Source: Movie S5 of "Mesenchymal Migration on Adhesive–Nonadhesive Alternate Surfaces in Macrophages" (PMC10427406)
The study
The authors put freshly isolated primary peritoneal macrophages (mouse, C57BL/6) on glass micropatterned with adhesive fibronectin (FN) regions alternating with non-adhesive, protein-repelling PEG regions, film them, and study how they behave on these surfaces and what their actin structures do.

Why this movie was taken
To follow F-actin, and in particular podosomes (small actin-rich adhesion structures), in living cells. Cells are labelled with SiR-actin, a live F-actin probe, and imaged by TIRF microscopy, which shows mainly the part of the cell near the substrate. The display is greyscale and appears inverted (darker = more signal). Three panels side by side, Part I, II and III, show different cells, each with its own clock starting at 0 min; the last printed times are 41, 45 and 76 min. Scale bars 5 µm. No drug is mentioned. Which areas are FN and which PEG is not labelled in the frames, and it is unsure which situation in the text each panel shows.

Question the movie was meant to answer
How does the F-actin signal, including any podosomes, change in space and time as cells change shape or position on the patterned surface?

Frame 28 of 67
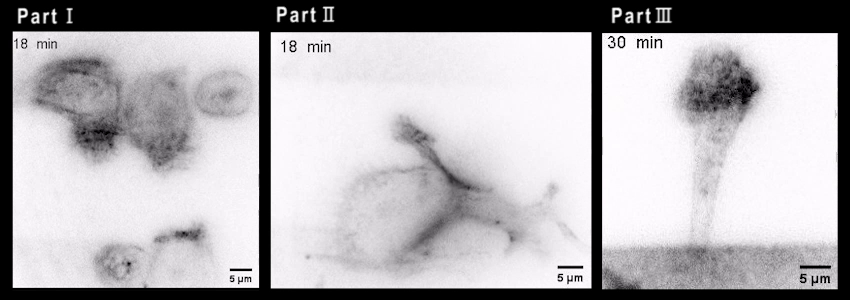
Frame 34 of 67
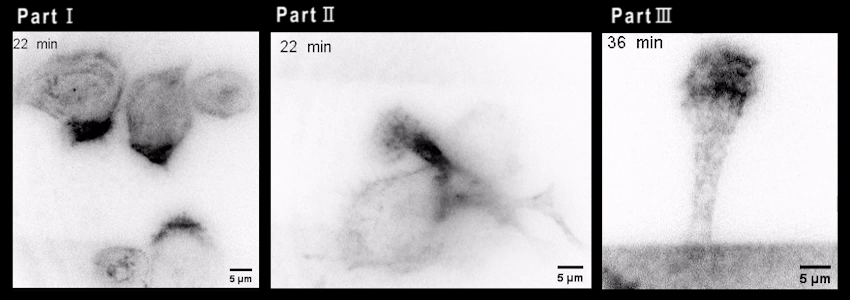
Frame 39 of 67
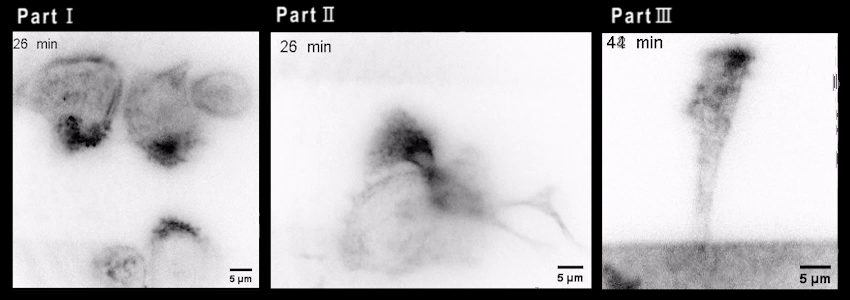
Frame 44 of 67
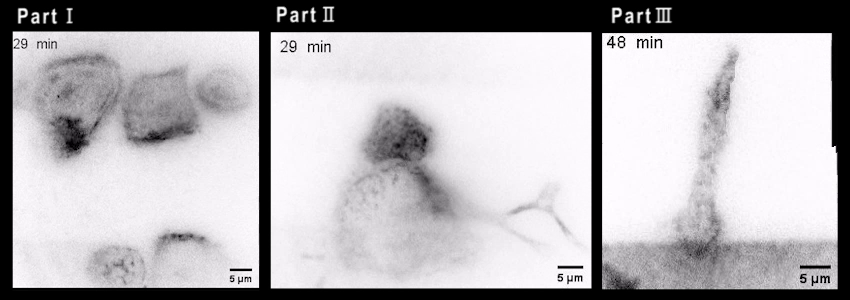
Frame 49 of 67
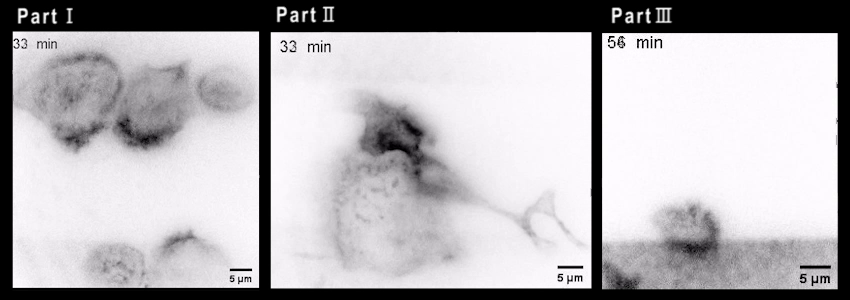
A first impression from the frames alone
A large, smooth, actin-poor lobe balloons out and collapses within a few minutes while actin at the neck is dense. A very faint, rounded lobe roughly 10 µm across appears at about 22-23 min and becomes hazy folds by 25-26 min. It coincides with a dense neck patch and loss of the long tail bar. Its round outline and weak actin resemble a pressure-driven bleb or a veil lifted off the surface more than an Arp2/3-rich lamellipodium. The bridging extension and the late Part III lobe are also actin-poor, so these cells may enter the unlabelled zone by a different protrusion mode from their dense fronts. The bleb interpretation is inference.

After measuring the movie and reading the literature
A faint cell flap appears, folds and withdraws
A thin, faint sheet appears over several minutes at the side of one macrophage, then folds up and pulls back in under three minutes, which looks more like a cell skirt that failed to stick than a pressure-blown bubble, although the film cannot settle it.

No test in this data set can decide what drove the lobe: there is no membrane dye, height information, fast imaging or drug treatment of it. What follows separates what is seen from what is inferred.

Seen. In one of the two cells of Part II a faint rounded sheet stands beside the neck, joined to it. Its signal rises from about frame 25, reaches 12-15 levels above background, and is back at the starting level by frame 41. The threshold limit moves out about 11 µm in 7.5 min and returns about 9 µm in 2.7 min. But in frames 26-31 that limit is the border of a haze; an outline is resolved only from frame 32-33, already near full size. A rim near the edge is clear at frames 35-37 on two of three rays, and at frame 38 a dense fold travels inward.

The faintness is not special. The left cell of the panel sends out similarly faint fronts twice and withdraws both, at 1.8 and 1.2 µm/min out and 1.6 and 2.2 back. TIRF dims anything off the glass, so weak signal does not prove little actin. In Movie 1, in DIC, two smooth thin lobes in one cell are transient: one is a crumpled edge by the next frame, another, beside a neck, is gone a frame later. Thin rounded sheets are present in three of five other movies opened.

Inferred. A failed lamella that folds into a ruffle fits the fold, the left-cell events and the DIC sheets; I put it at about 65%. A bleb stays at about 20%: the early membrane position is unresolved, the late rim would fit a cortex re-forming under a bleb, and the withdrawal, 3.4 µm/min, is faster than either left-cell event. The outward rate is also above the paper's means of 0.68 and 0.92 µm/min. The link to neck and tail is loose: the tail bar fades first and the neck stays dense afterwards.

The source does not describe the lobe. Figure 3C seems to show a later part of the panel, and the supplement reports podosome loss on reaching fibronectin, which accounts for the actin-poor bridge. A review ties ruffling to poor lamellipodial adhesion. What is left is one modest example of a known kind of behaviour, and nothing here shows a separate protrusion mode on PEG.

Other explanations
1. Pressure-driven bleb (about 20%). For: round outline, weak actin, outline first resolved near full size, late rim, dense neck. PMC3989058 says a bleb begins free of F-actin, then gains a cortex whose contraction can retract it, which fits the late rim. Against: several minutes of rising signal; collapse through a fold rather than a shrinking sphere; look-alikes in DIC are flat sheets. Fast bleb timing is established knowledge; the papers opened gave no usable duration.
2. Sheet already present above the TIRF field that settles toward the glass (counted within the main reading as its off-the-glass form): explains the haze at 26-31 before an edge.
3. Out-of-focus upper surface or another cell (about 8%): against, the lobe stays joined to the neck and withdraws into it.
4. Scatter from the neck as the whole effect (about 4%): far background rises 1-2 levels at frames 32-36, but the lobe has its own outline and is gone at frame 41 with the neck still bright. Scatter may add to the early haze.
5. Other or mixed (about 3%).

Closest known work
Nearest opened: PMC11507850 (ruffle review; passages). It says ruffles fold backward and move centripetally, and cites Borm et al. 2005 that they follow from inefficient lamellipodia adhesion (Borm not opened). Same: sheet folds and moves inward. Differs: cell type and surface; poor adhesion is not shown here. Left as new: one faint example in a macrophage beside PEG.
PMC10427406 (source; passages, figure 3, supplement): same cells and movie; no account of transient sheets.
PMC3989058 (bleb review; passages): bleb life cycle; our lobe shares weak actin and a late rim, but folds.
PMC7817837 (passages): expanding blebs lack an acto-myosin cortex, which reforms for retraction; other cells.
PMC4632591: queried, no passage returned.

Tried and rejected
Neck halo as the whole explanation: rejected by frame 41, though it may contribute to the early haze. Uniquely low actin: not supported by the left-cell comparison. Tight link with tail loss: the tail bar fades from frame 20, before the lobe. My own first claim that a rim exists throughout growth: withdrawn, since only frames 35-37 place it near the edge. My claim of edge tracking from frame 25: narrowed to signal rise. Only the 130° ray of the left cell was used for speeds, because the 110° threshold hits the pattern band. Movies 6 and 9 cannot test lobe frequency at their frame intervals. The Part III late lobe was not measured.

